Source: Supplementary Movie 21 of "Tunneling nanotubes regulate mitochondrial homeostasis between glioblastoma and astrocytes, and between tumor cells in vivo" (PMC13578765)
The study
The authors film thin membrane bridges between cells (tunneling nanotubes, TNTs) and mitochondria in cultured glioblastoma cells and astrocytes, and then in tumours of living mice using intravital two-photon microscopy.

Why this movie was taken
It belongs to the live-animal part. Human head and neck carcinoma cells (HN12) were injected into the tongue of immunocompromised nude mice as a 1:1 mix of two populations: donors with mitoGFP (mitochondria, green) and LifeAct-BFP2 (actin, blue), and acceptors with F-tractin-mCherry (actin, red). The anaesthetised mouse was imaged after a tumour formed. Single panel, apparently a 3D rendering or projection of a z-stack. Scale bar 20 µm. The printed clock runs from 0:00 to 30:33, probably min:s (unit not printed; the methods give sessions of up to 2 h at 2 or 5 min intervals). The file has many more frames than such intervals would give, so some may be interpolated or view changes. The caption gives only the movie number; the content is inferred from the text and colours.

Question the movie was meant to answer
Are there thin connections between tumour cells in the living tongue, and which labelled population do the cells involved belong to?

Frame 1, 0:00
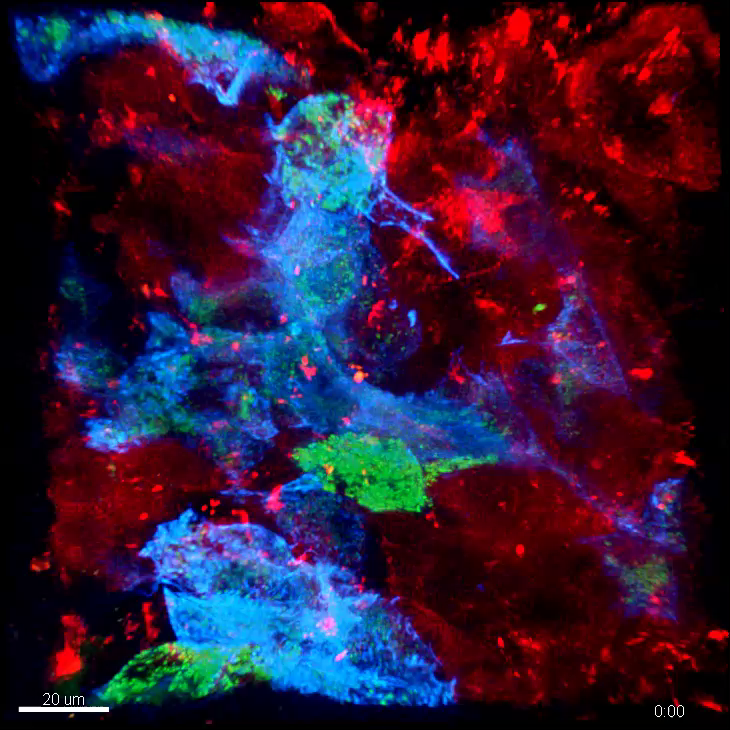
The system is a living tumour in a mouse tongue, built from human HN12 carcinoma cells of two populations. Donors carry mitoGFP in mitochondria and LifeAct-BFP2 on actin filaments, while acceptors carry F-tractin-mCherry on actin. Tumour cells can extend actin-supported protrusions. In culture, a TNT is a thin, actin-rich bridge with continuous membrane that can let organelles such as mitochondria pass between cells. The experiment asks whether such bridges form within tissue, and between which populations.

At the start, donors form an elongated, branching cluster among broad, dimmer mCherry areas that are probably acceptors packed around them. The brightest mCherry specks may include debris or autofluorescent stromal cells. LifeAct marks fine spikes along donor edges, and one rounded donor sends out a forked set of thin processes, the longest nearly 30 µm, toward the mCherry-rich side. Its tip has no clear partner, so it could be a filopodium-like protrusion, a retraction fibre or a bridge whose far end is dim. Fine actin strands also run between donor patches on that side of the field.

Two cells show strong mitoGFP but little LifeAct, probably because expression varies; one has a tapering arm containing mitochondria. No transfer can be judged from one time point.

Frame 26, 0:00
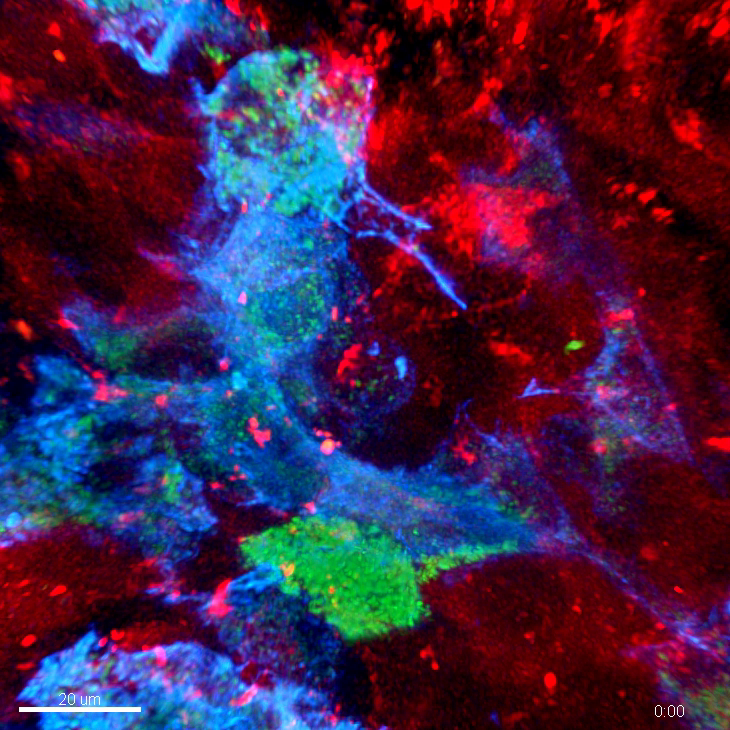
No biological time passes here: the clock stays at 0:00 and the view only moves closer, so the donors' apparent growth and displacement are not migration or spreading.

At this magnification the rounded donor's forked process keeps a LifeAct-rich shaft, as expected if bundled actin filaments support it. The shaft leaves the cell edge as several roots, and its long branch ends among mCherry-dim tissue. Faint mCherry strands lie near the tip, but no continuous join to an acceptor is resolved, so a bridge is still unproven. One small mixed mitoGFP–mCherry spot sits on the shaft near its middle, perhaps a donor mitochondrion overlapped by acceptor signal; the rest of the shaft shows no clear mitoGFP. A donor patch on the opposite side of that dim area bears a shorter, forked LifeAct spike, so more than one donor makes protrusions.

Beside the donor column, a round body about 15 µm across has a faint LifeAct rim and bright LifeAct and mCherry fragments. It may be a rounded or dying cell containing debris, or simply overlapping material from both populations.

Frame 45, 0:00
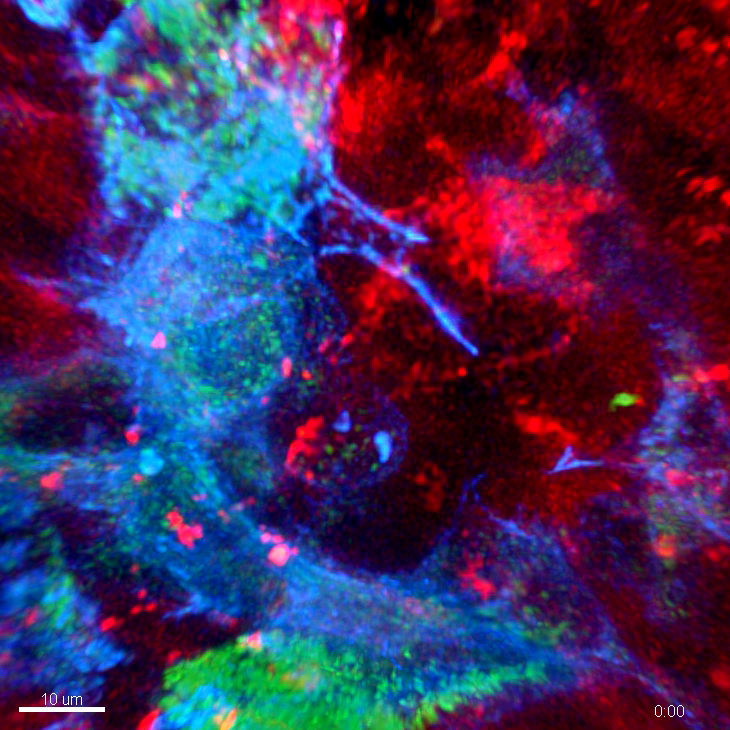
The tumour is still at its first time point, with the clock at 0:00 and only the view moving closer, so nothing here reports growth, migration or organelle transfer.

The closer view shows how the protrusions are arranged. The rounded donor's two main LifeAct-rich branches approach each other partway out, and only one continues, ending about 16 µm short of the forked spike from the donor patch opposite. Both protrusions reach into the same mCherry-dim region, but no LifeAct strand joins them, so a donor-to-donor bridge is no better supported than a donor-to-acceptor one. The spot on the long shaft near its middle carries both mitoGFP and mCherry, with an mCherry patch right beside it; the mCherry could be acceptor material touching the shaft or simply lie at another depth.

The round body beside the donor column also contains fine mitoGFP puncta along with its LifeAct rim. That favours a donor-derived cell, perhaps dying or having taken up mCherry-positive debris, although overlap with neighbours remains possible.

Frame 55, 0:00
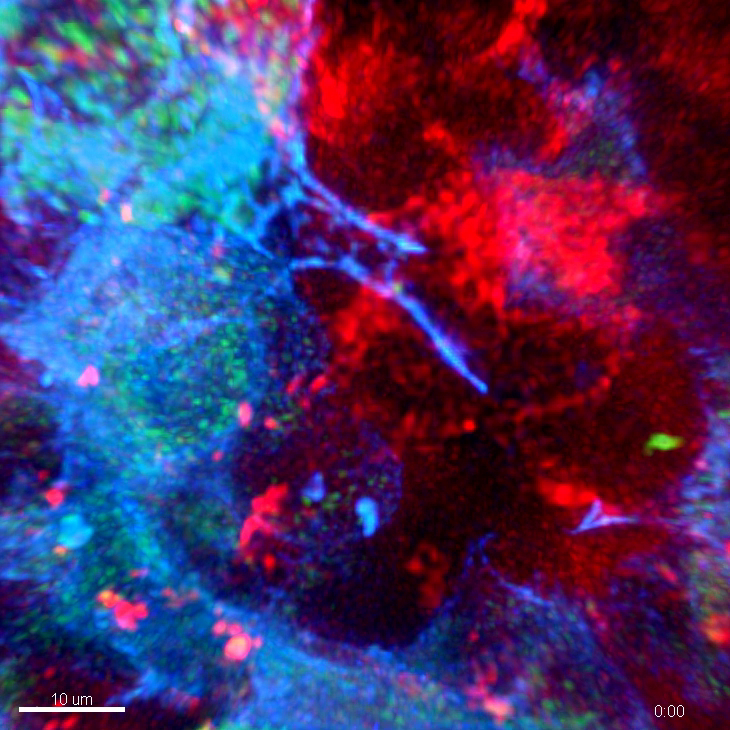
The tumour is still at clock 0:00, so no biological change is shown. The long LifeAct shaft keeps its length of about 22 µm, measured against the scale bar, and the gap to the opposite donor's spike stays near 16 µm, as expected from a closer view alone.

Fine LifeAct struts now appear between the rounded donor's two branches where they come close, suggesting one branched actin structure rather than two independent protrusions, though overlap in depth could mimic this. A beaded F-tractin strand passes about 4 µm beyond the long tip. It is probably the actin cortex or border of a dim acceptor, which would place the tip near an acceptor without proving contact.

A bright mitoGFP body about 3 µm long also lies in the mCherry-dim tissue, without an obvious LifeAct outline. It could be donor mitochondria inside an acceptor, a donor fragment or autofluorescent debris. Its position alone does not show transfer through a TNT.

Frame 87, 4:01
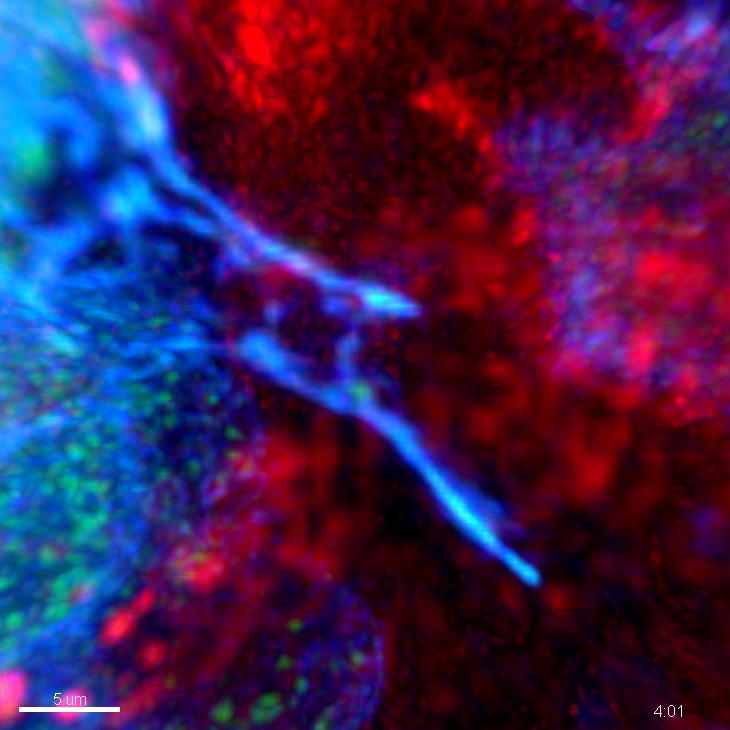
The donor's protrusion holds steady through the first four minutes of real time, although the view is still moving closer. Against the scale bar, the long LifeAct shaft stays near 22 µm, and the strut still links it to the shorter branch. The donor is neither extending it quickly nor withdrawing it, which fits a stable, bundled actin core, though slow turnover cannot be seen here.

The mitoGFP-positive spot, about 1 µm across, stays where the strut meets the shaft. Its mCherry share falls sharply while its mitoGFP barely changes, so the mixed look at 0:00 came mostly from mCherry overlapping it. It could be a donor mitochondrion held at the branch point, though a small autofluorescent body remains possible. It has not moved along the shaft, so no transport is shown.

Surrounding F-tractin signal dims, most of it in one step near three minutes, and the strand beyond the tip is no longer resolved, probably from a depth or detection change or bleaching rather than acceptor retreat. Contact with an acceptor remains unproven.

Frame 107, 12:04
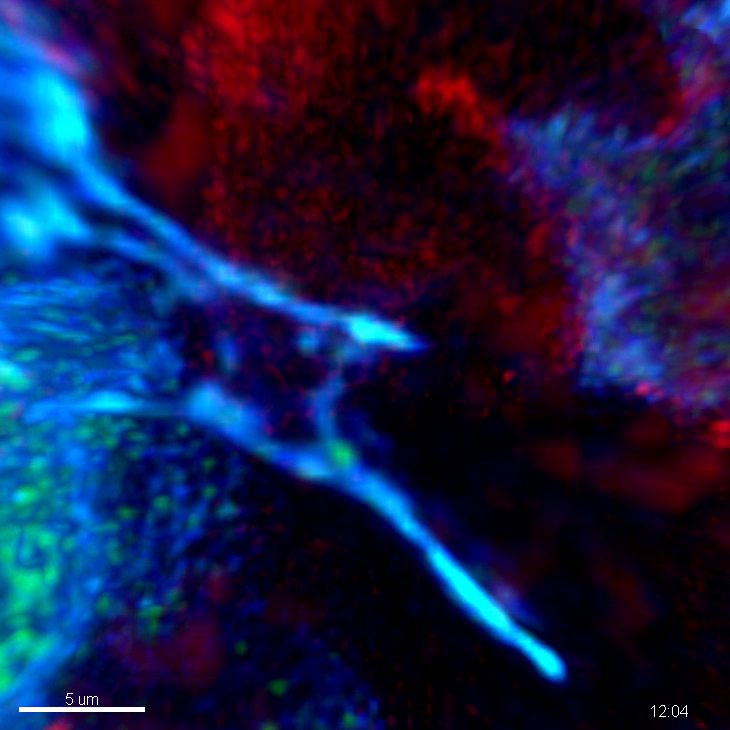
The donor's branched protrusion behaves as a long-lived structure, keeping its form through 12 minutes while the view still moves closer. Measured against the scale bar, about 12–13 µm of shaft still lies beyond the strut, and the strut still joins the two branches. A searching filopodium would usually extend or retract over minutes, so a stabilised, bundled actin core is more likely. A thin LifeAct strand now more clearly ties the long branch's thick base to the donor body.

The mitoGFP spot stays at the branch point. It remains bright while surrounding mCherry fades, which weakens the overlap explanation and favours a donor mitochondrion held there. Its brightness flickers along with LifeAct, so this is not activity, and no transport is shown.

F-tractin signal falls while LifeAct stays sharp, which favours mCherry bleaching over the depth shift I suggested earlier, though the loss is patchy. The tip still ends without a visible partner, and a dim acceptor there could now go undetected.

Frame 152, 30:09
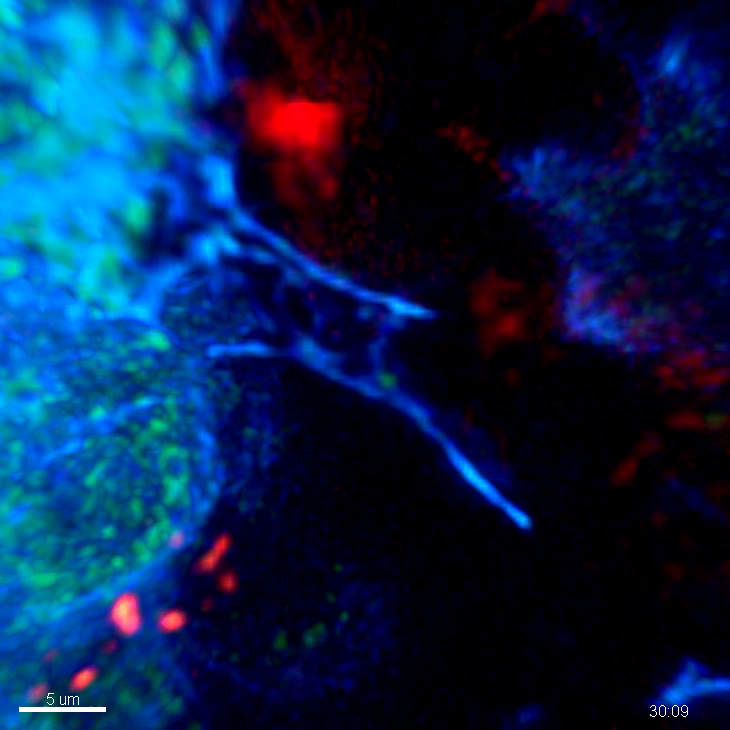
The donor protrusion persists through 30 minutes without visible growth, collapse or capture of a partner. Against the scale bar, the shaft beyond the strut is still about 12 µm. The strut and the mitoGFP spot at its foot keep their places, so a mitochondrion held at the branch point remains likelier than one in transit.

The widening view changes the anatomy. The short branch's roots run into a bright, mitoGFP-containing donor mass beside the rounded donor, and the long branch's thin strand now seems to end at the rounded donor's edge. I assigned both branches to the rounded donor, but they may come from two neighbouring donors, cross-linked by struts.

F-tractin signal brightens only briefly near 13 and 18 minutes, for about one imaging volume each time, and then falls back. These flickers look like depth or detection changes riding on a continuing loss, not recovery by the acceptors. A compact mCherry body about 5 µm wide brightens beside the short branch's base, perhaps acceptor material shifting into the imaged depth.

A LifeAct process, probably the opposite donor's spike, re-enters view about 13 µm from the long tip. No join is visible.

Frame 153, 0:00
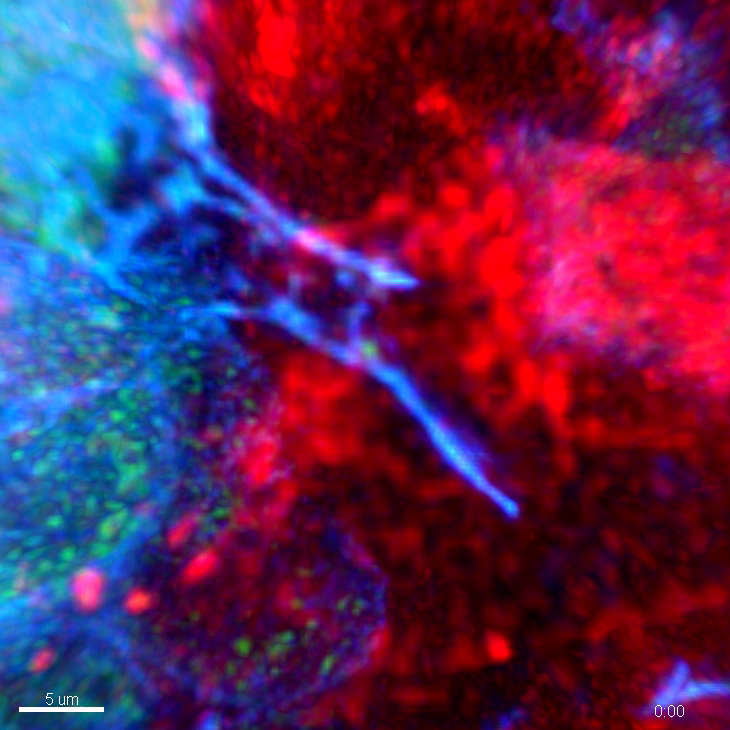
The tumour does not regain its F-tractin: the clock has returned to 0:00, so this is a replay that sets the start beside the end at nearly the same magnification. Both LifeAct branches, their strut and the mitoGFP spot keep their arrangement. The long shaft beyond the strut measures about 13 µm at the start and 12 µm at the end, but neighbouring distances shrink too, so a tilt or tissue shift explains this better than retraction.

The cell mass facing the short branch, about 7.5 µm from its tip, looks strongly mCherry-positive at the start. By the end, the same outline holds mainly LifeAct with faint mitoGFP, so a donor probably lies there, overlapped by acceptor material. mCherry-rich clumps between them come closer to the tip, but no join is resolved.

The round body's LifeAct rim and mitoGFP puncta are also clearer at the start, so focus or tissue movement probably contributes to the later losses alongside mCherry bleaching.

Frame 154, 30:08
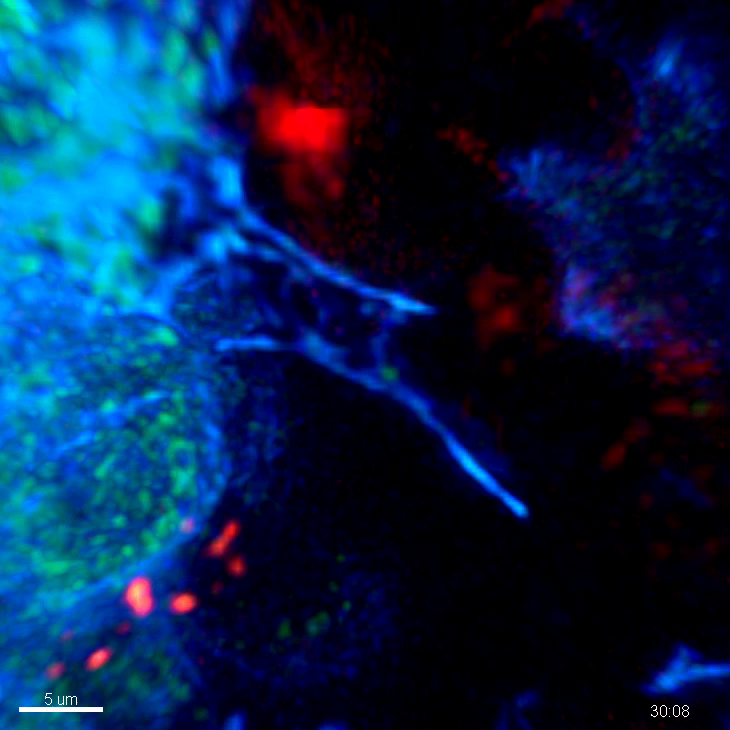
The replay reaches the same half-hour endpoint, so no later biology is added, but it separates movement of the donors from movement of their protrusions. The rounded donor's edge and its neighbouring bright mCherry fragments shift 2–3 µm toward the protrusions, the branch point by almost 2 µm, and the long tip by less than 1 µm. The shaft shortens about 10% on both sides of the branch point, which fits tissue compression or tilt better than actin loss at the tip. The nearly fixed tip may be anchored to matrix or an unseen cell, although uneven tissue deformation could do the same.

The mitoGFP spot and strut move with the shaft, so neither shows transport. The fragments stay bright while diffuse F-tractin is lost, making autofluorescent or ingested debris more likely than acceptor cortex.

Both branches therefore remain donor-derived, persistent protrusions; a completed bridge to either population is still unproven.

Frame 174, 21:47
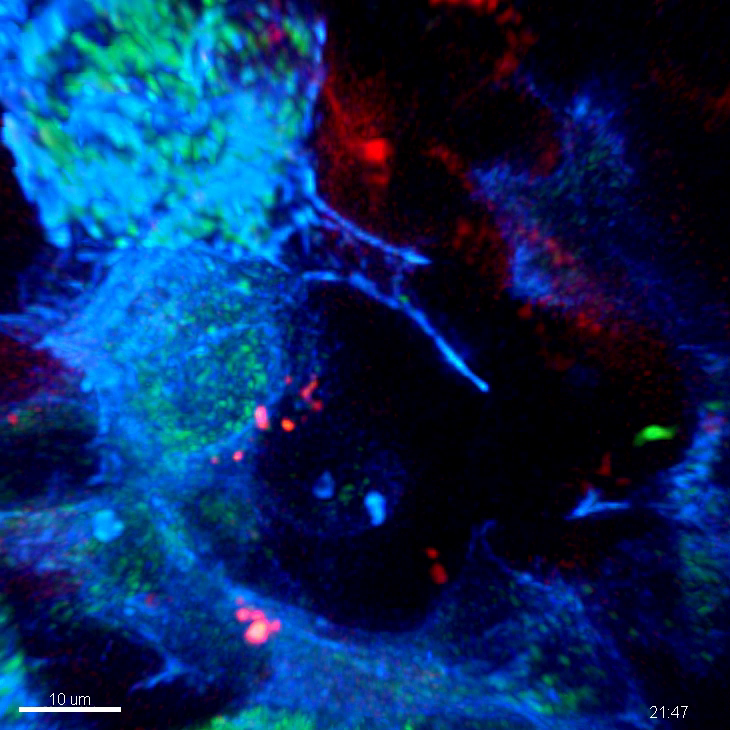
The donors and their protrusions keep the same arrangement. The clock runs backward, from 30:08 to 21:47, while the view widens, so I describe the interval in true order. The long shaft stays near 21 µm and the part beyond the strut near 12 µm, with the mitoGFP spot still at the branch point; neither growth nor transport occurs. The gap to the opposite donor's spike measures about 15 µm at 21:47 and 13 µm at 30:08, but at clock 0:00 it also shrank, from nearly 18 to 14 µm, as the view came closer. Perspective between two depths therefore explains most of the difference, and the donors are not shown to approach each other.

The compact mCherry body near the short branch widens from about 2.5 to 5 µm. It may be an acceptor process, debris or a stromal cell shifting into the imaged depth.

The wider view shows donors almost enclosing the dim region, one raising a faint LifeAct spike into it. Its smooth lower border suggests an unlabelled or bleached cell there rather than empty space. The separate mitoGFP body remains about 17 µm from the long tip, so no link between them is shown.

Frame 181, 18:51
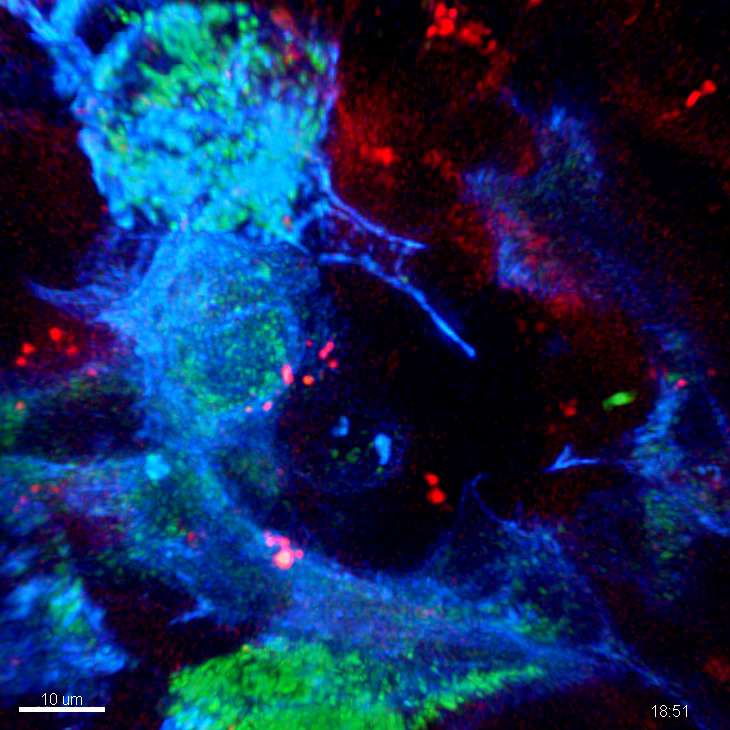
The donors again hold their thin actin structures steady; the clock is running backward and the view widening, so I describe 18:51 to 21:47 in true order. The long LifeAct shaft stays near 21 µm, with about 12 µm beyond the strut and the mitoGFP spot still at the branch point. The gap to the opposite donor's spike is about 16 µm at 18:51 and 15 µm at 21:47, a difference that the closer view alone could produce.

At 18:51 a LifeAct-rich projection from the rounded donor appears to run without a break into the forked arm of the elongated donor beyond it. The two stay merged until this part leaves the closer view. This is the first candidate donor–donor link of this kind, but a single viewing direction cannot separate true contact from two arms crossing at different depths.

Diffuse F-tractin is brighter for about one imaging volume around 18:51 and then returns to its low level, probably a depth or detection change. Acceptors could hardly gain and lose actin together that fast.

On the donor's opposite side, a tapered LifeAct process ends beside mCherry-positive, probably acceptor, territory, but no join is resolved.

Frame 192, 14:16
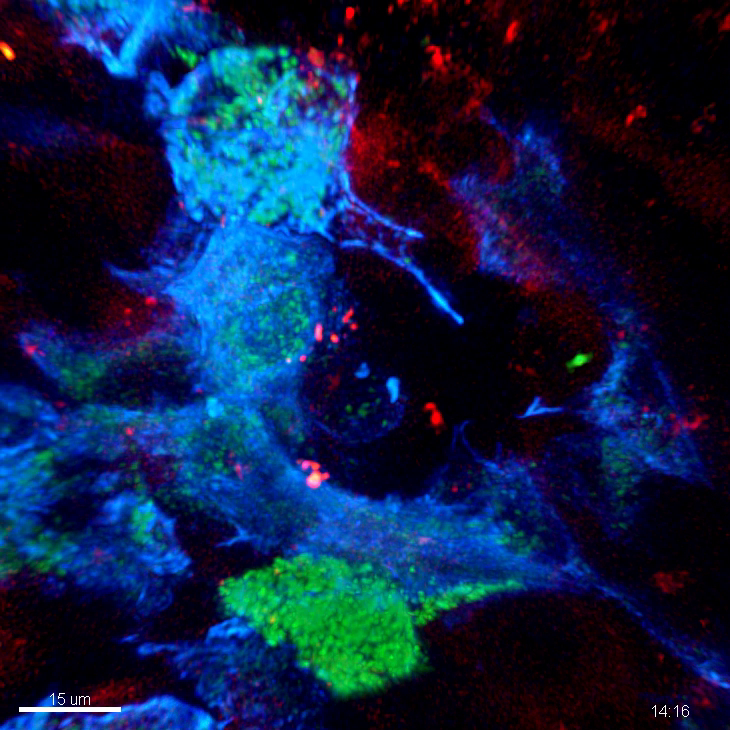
The rounded donor appears to meet its neighbour from 14:16 to 18:51; the clock is again running backward and the view widening, so I describe the interval in true order. Its lobed LifeAct projection starts about 2 µm or less from the tip of the elongated donor's forked arm, the two outlines touch by about 15 minutes, and LifeAct looks continuous between them by 18:51. This could be contact made by a growing projection, or two protrusions crossing at different depths.

The thin protrusions stay put. The long LifeAct shaft stays near 21 µm, and its tip stays about 16 µm from the opposite donor's spike and roughly 18 µm from the separate mitoGFP body, which fits stable actin bundles. The mitoGFP spot at the branch point is too small to follow reliably at this scale.

The wider view shows a donor at the lower border of the dim region narrowing into a LifeAct-positive process that runs nearly 30 µm before leaving the field. At 1–2 µm thick, it is probably a drawn-out cell arm or thick protrusion rather than a typical TNT, and its partner, if any, is unseen.

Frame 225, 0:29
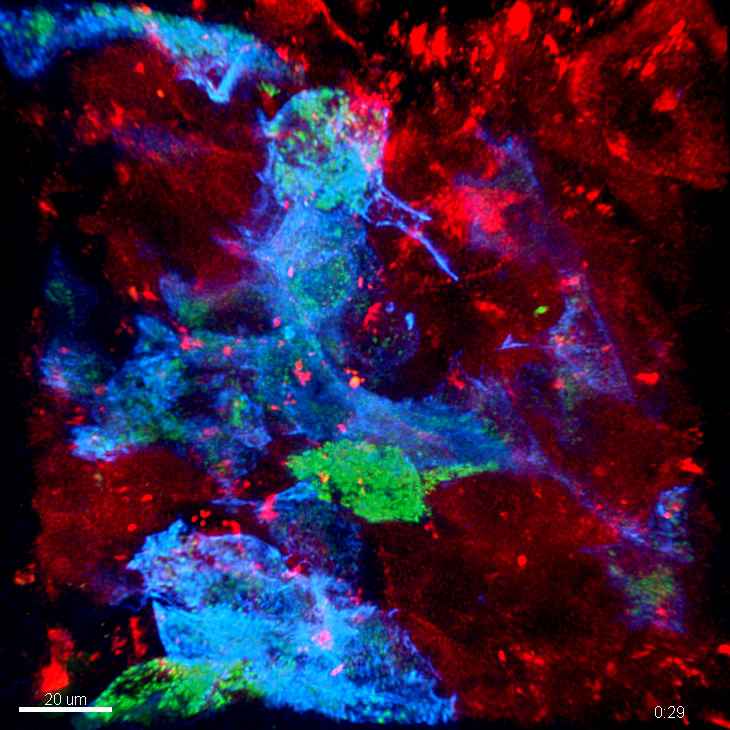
The rounded donor slowly reaches toward the elongated donor from 0:29 to 14:16; the clock again runs backward while the view widens, so I describe the interval in true order. At first a LifeAct stub 3–4 µm long stands on its corner, about 7 µm from the tip of the elongated donor's forked arm. The stub thickens into a lobed projection about 6 µm long, and the gap shrinks steadily to about 2 µm. Part of the approach comes from the rounded donor's edge shifting, and a depth shift could expose a pre-existing projection.

The thin shaft does not change: it measures about 22–24 µm throughout, and its tip stays roughly 17 µm from the opposite donor's spike.

The drawn-out donor arm reaches, after nearly 30 µm, a LifeAct patch that also contains mitoGFP, so both ends are donor-labelled. It could join two donors or be one stretched cell. It looks thick for a TNT, and no mitochondria are seen moving along it.

Acceptor F-tractin fades over the first 12 minutes, with the largest step near three minutes, while LifeAct persists. Bleaching plus a depth or detection change would fit. An mCherry clump overlapping a thin process on another donor fades too, so a lasting acceptor contact there cannot be established.

